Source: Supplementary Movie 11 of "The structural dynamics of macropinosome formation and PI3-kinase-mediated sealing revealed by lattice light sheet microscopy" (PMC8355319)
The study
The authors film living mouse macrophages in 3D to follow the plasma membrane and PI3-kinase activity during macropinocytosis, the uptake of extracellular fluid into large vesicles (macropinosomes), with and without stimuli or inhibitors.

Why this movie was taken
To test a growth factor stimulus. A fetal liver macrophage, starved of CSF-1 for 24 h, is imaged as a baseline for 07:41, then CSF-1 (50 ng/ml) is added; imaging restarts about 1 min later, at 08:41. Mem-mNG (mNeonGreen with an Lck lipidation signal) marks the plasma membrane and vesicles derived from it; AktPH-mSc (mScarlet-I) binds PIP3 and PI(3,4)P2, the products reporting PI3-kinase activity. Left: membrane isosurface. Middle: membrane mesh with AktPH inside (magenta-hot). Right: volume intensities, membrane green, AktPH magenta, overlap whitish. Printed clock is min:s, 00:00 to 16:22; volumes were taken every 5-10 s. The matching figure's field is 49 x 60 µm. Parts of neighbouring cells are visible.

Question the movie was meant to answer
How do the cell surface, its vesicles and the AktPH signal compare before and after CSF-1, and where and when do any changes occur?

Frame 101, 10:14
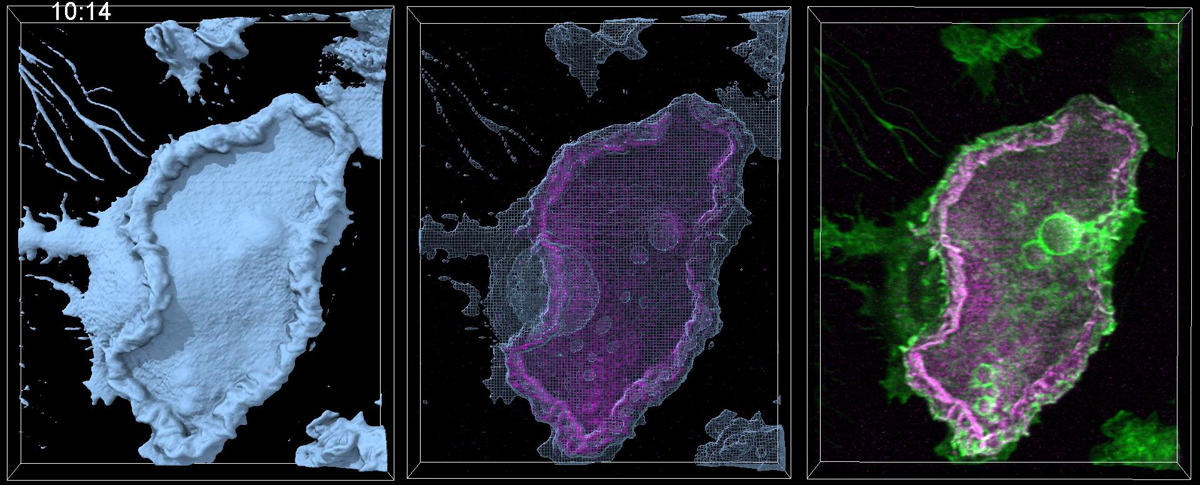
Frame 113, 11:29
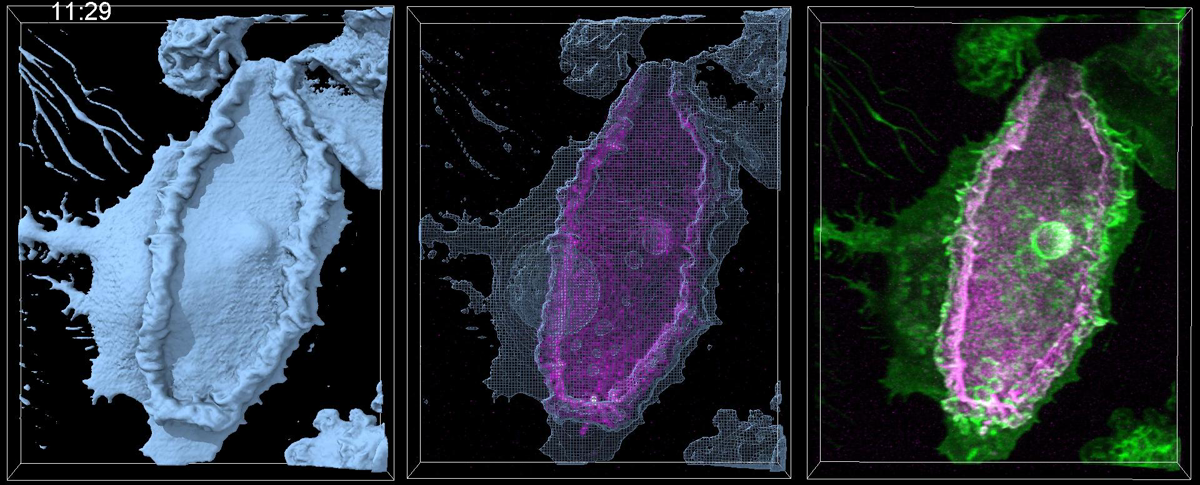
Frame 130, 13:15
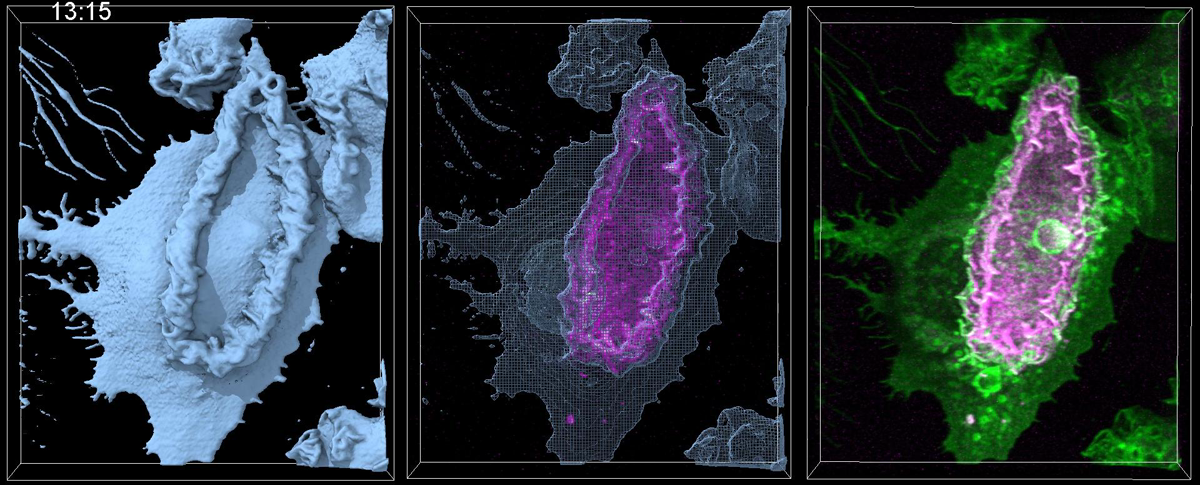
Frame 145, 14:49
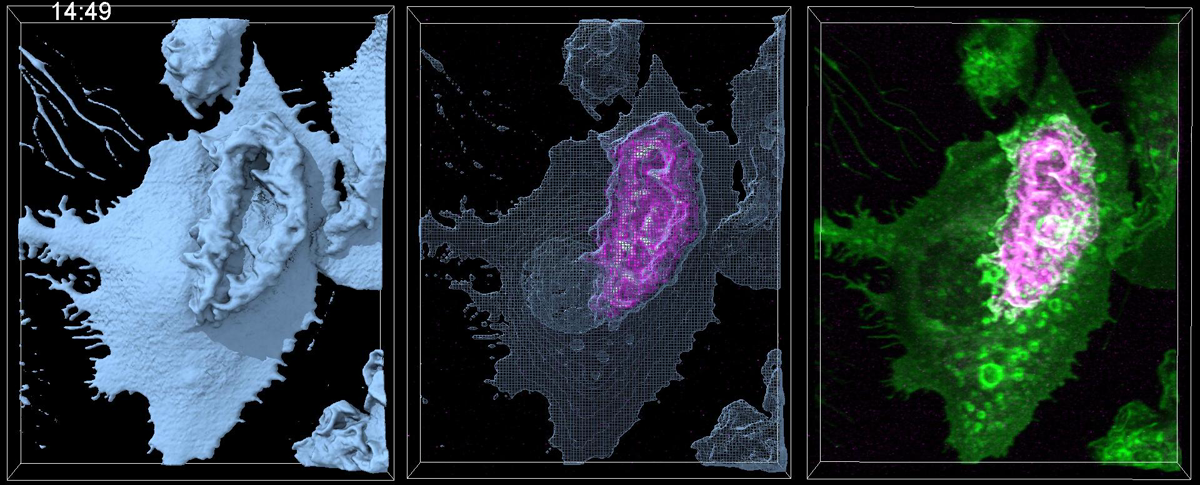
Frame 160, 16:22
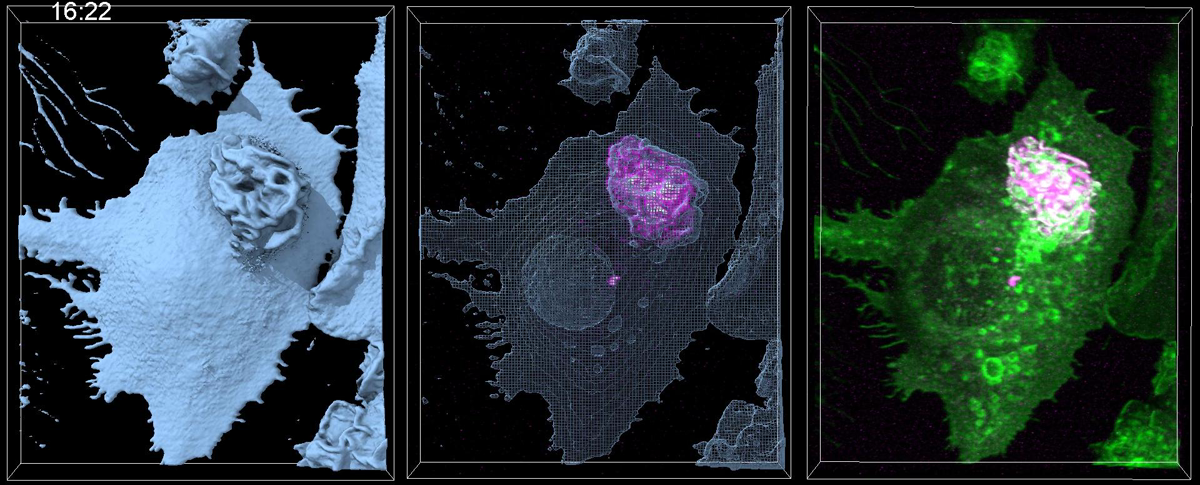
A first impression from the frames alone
PI3-kinase products return in a second pulse on a vesicle-like body after first fading. Seen: the body turns AktPH-rich at about 12:00-12:30, loses most AktPH by 12:55, regains it by 13:15 and loses it by about 13:34, while Mem-mNG stays in place. Known: macropinosome PIP3 is usually described as a single peak around closure, followed by loss, and some phagosomes show repeated actin flashes. Inference: this may be a matching lipid oscillation on a sealed vesicle, either PI3-kinase restarting or PI(3,4)P2 following PIP3. An unsealed cup reopening, or a second object crossing, is possible.

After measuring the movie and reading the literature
Small vesicle lights up twice with PI3-kinase lipids
In one macrophage given growth factor, one roughly one-micrometre membrane body left behind the closing surface ring gained, lost, regained and lost again a marker for PI3-kinase lipids within about a minute and a half; whether it was a sealed vesicle was not tested.

Three tests that the mechanism needs could not be run: the raw 3D volumes, a fluid dye to prove sealing, and separate probes for PIP3 and PI(3,4)P2. The case rests on one clear body in one cell.

When a macrophage takes up fluid, PI3-kinase lipids build up in the ruffle and flare briefly around the new macropinosome after it closes. The source paper uses that flare as its mark of a finished macropinosome. The first reader saw one small body, left behind as the CSF-1-induced ring swept past, flare twice.

The pixels bear this out. The body emerges at the ring margin in frames 114-116, peaks at frame 122, drops to about an eighth by frame 127, returns at 130-131 and is gone at 133; the peaks are about 53 s apart. Membrane signal is present throughout. The mesh panel gives the same curve, and at both peaks the lipid signal matches the membrane body in position and shape. Two neighbours stay dark. The surface above is flat from about frame 119, so a ruffle in the projection is unlikely.

Some measurements limit this. Before frame 120 the two signals are offset by up to 2.6 pixels. The census of 90 tracks is a weak negative: two crossed threshold, once each, and the target's own track began too late to catch its first pulse. A separate AktPH spot nearby is bright at nearly the same time as pulse 2, so a second object at another depth remains possible.

The cause is untested. A sealed vesicle switching PI3-kinase on again and a poorly sealed body re-opening and re-closing fit about equally well. The near-complete trough argues against simple conversion of PIP3 to PI(3,4)P2 (inference).

Repetition is not shown: 0 of 4 other movies gave a match. In Movie 5 one large macropinosome loses about half its signal and regains it about five minutes after closure; the legend calls that return post-closure recruitment. A late body in the main movie also dips and recovers, but is too unclear to count. Figure 6 does not show the second pulse.

The kind of event is known. On about 12% of zebrafish neutrophil phagosomes the same type of probe fades and returns, explained by unsealed phagosomes re-opening and re-closing. That may apply here. What my searches did not find is a case on a macrophage macropinosome with a sub-minute gap. It is a lead, not a finding.

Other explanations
1. A second AktPH-rich object above or below the body, about 20%. For: separate AktPH spots do occur in this lobe, and one about 35 px away is bright at frames 129-135, overlapping pulse 2. Against: pulse 2 grows and decays in place, follows the body's upward drift and matches its shape (correlation 0.92).
2. Surface fold entering the projection, about 3%. Against: flat isosurface at frames 122-135.
3. Rendering, bleaching or gain artefact, about 2%. Against: neighbours flat, mesh panel agrees, background steady.
4. PIP3 pulse followed by a PI(3,4)P2 pulse (a mechanism within same-body recruitment, overlaps a and b), about 10%. AktPH binds both. Against: direct conversion should keep AktPH bound; it falls to 13%. The probe cannot separate the lipids.
5. Ordinary cup-stage signal followed by the single post-closure spike, as in Movie 5, about 15% as the reading of the pair (also within same-body recruitment). For: closure time of this body was not seen. Against: pulse 1 already sits on a discrete body under a flat surface from about frame 119.

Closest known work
Nearest: PMC12444860 (opened): on about 12% of zebrafish neutrophil phagosomes PHAkt repeatedly fades and returns, typically four pulses, first return at minutes (examples 3 min 37 s, 6 min, 13 min); attributed to unsealed phagosomes re-opening and re-closing, dependent at least in part on PI3Kgamma. Same: probe type, fade and return on a small phagocyte organelle. Left as new: the setting only, a macropinosome-like body in a mouse macrophage after CSF-1, about 53 s between peaks, n = 1.
PMC8355319 (source, opened): single post-closure spike, plus the Movie 5 fade and late return.
PMC4310286 (opened): macrophage macropinosomes after M-CSF show a PIP3 spike about 20 s after ruffle closure, then DAG; no second spike in the passages read.
PMC2726762 (abstract only): Rab21 arrives after PIP3 falls. PMC8590015 (abstract only): Phafin2 recruited transiently to new macropinosomes. Both are leads, not tests.

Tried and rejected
Surface fold: not supported by the isosurface. Display or bleaching artefact: not supported, neighbours flat and mesh panel agrees. Common behaviour of nearby vesicles: 2 of 90 census tracks crossed threshold, each once; the census saw only one of the target's two pulses, so it is a weak negative. Three pulses: dropped, because the frame 120 dip is shared by Mem-mNG. Late body near the nucleus (frames 151-160): AktPH area falls to 168 px at 154 and 40 px at 157 and recovers to 153 px at 160, but early frames include the ring, membrane signal is weak and a second object is not excluded, so it is not counted. Movie 5: the measure uses the brightest green pixels of a region holding other membranes, and green itself falls from 158 to about 110, so the 90-46-86 course is approximate; the return from 46 to 86 occurs while green is steady. Movie 1: one spot fades in frames 1-12, a different one appears near frame 54; no re-pulse. Movie 3: vesicles fade after one bright phase. Movie 10: too crowded to follow bodies.

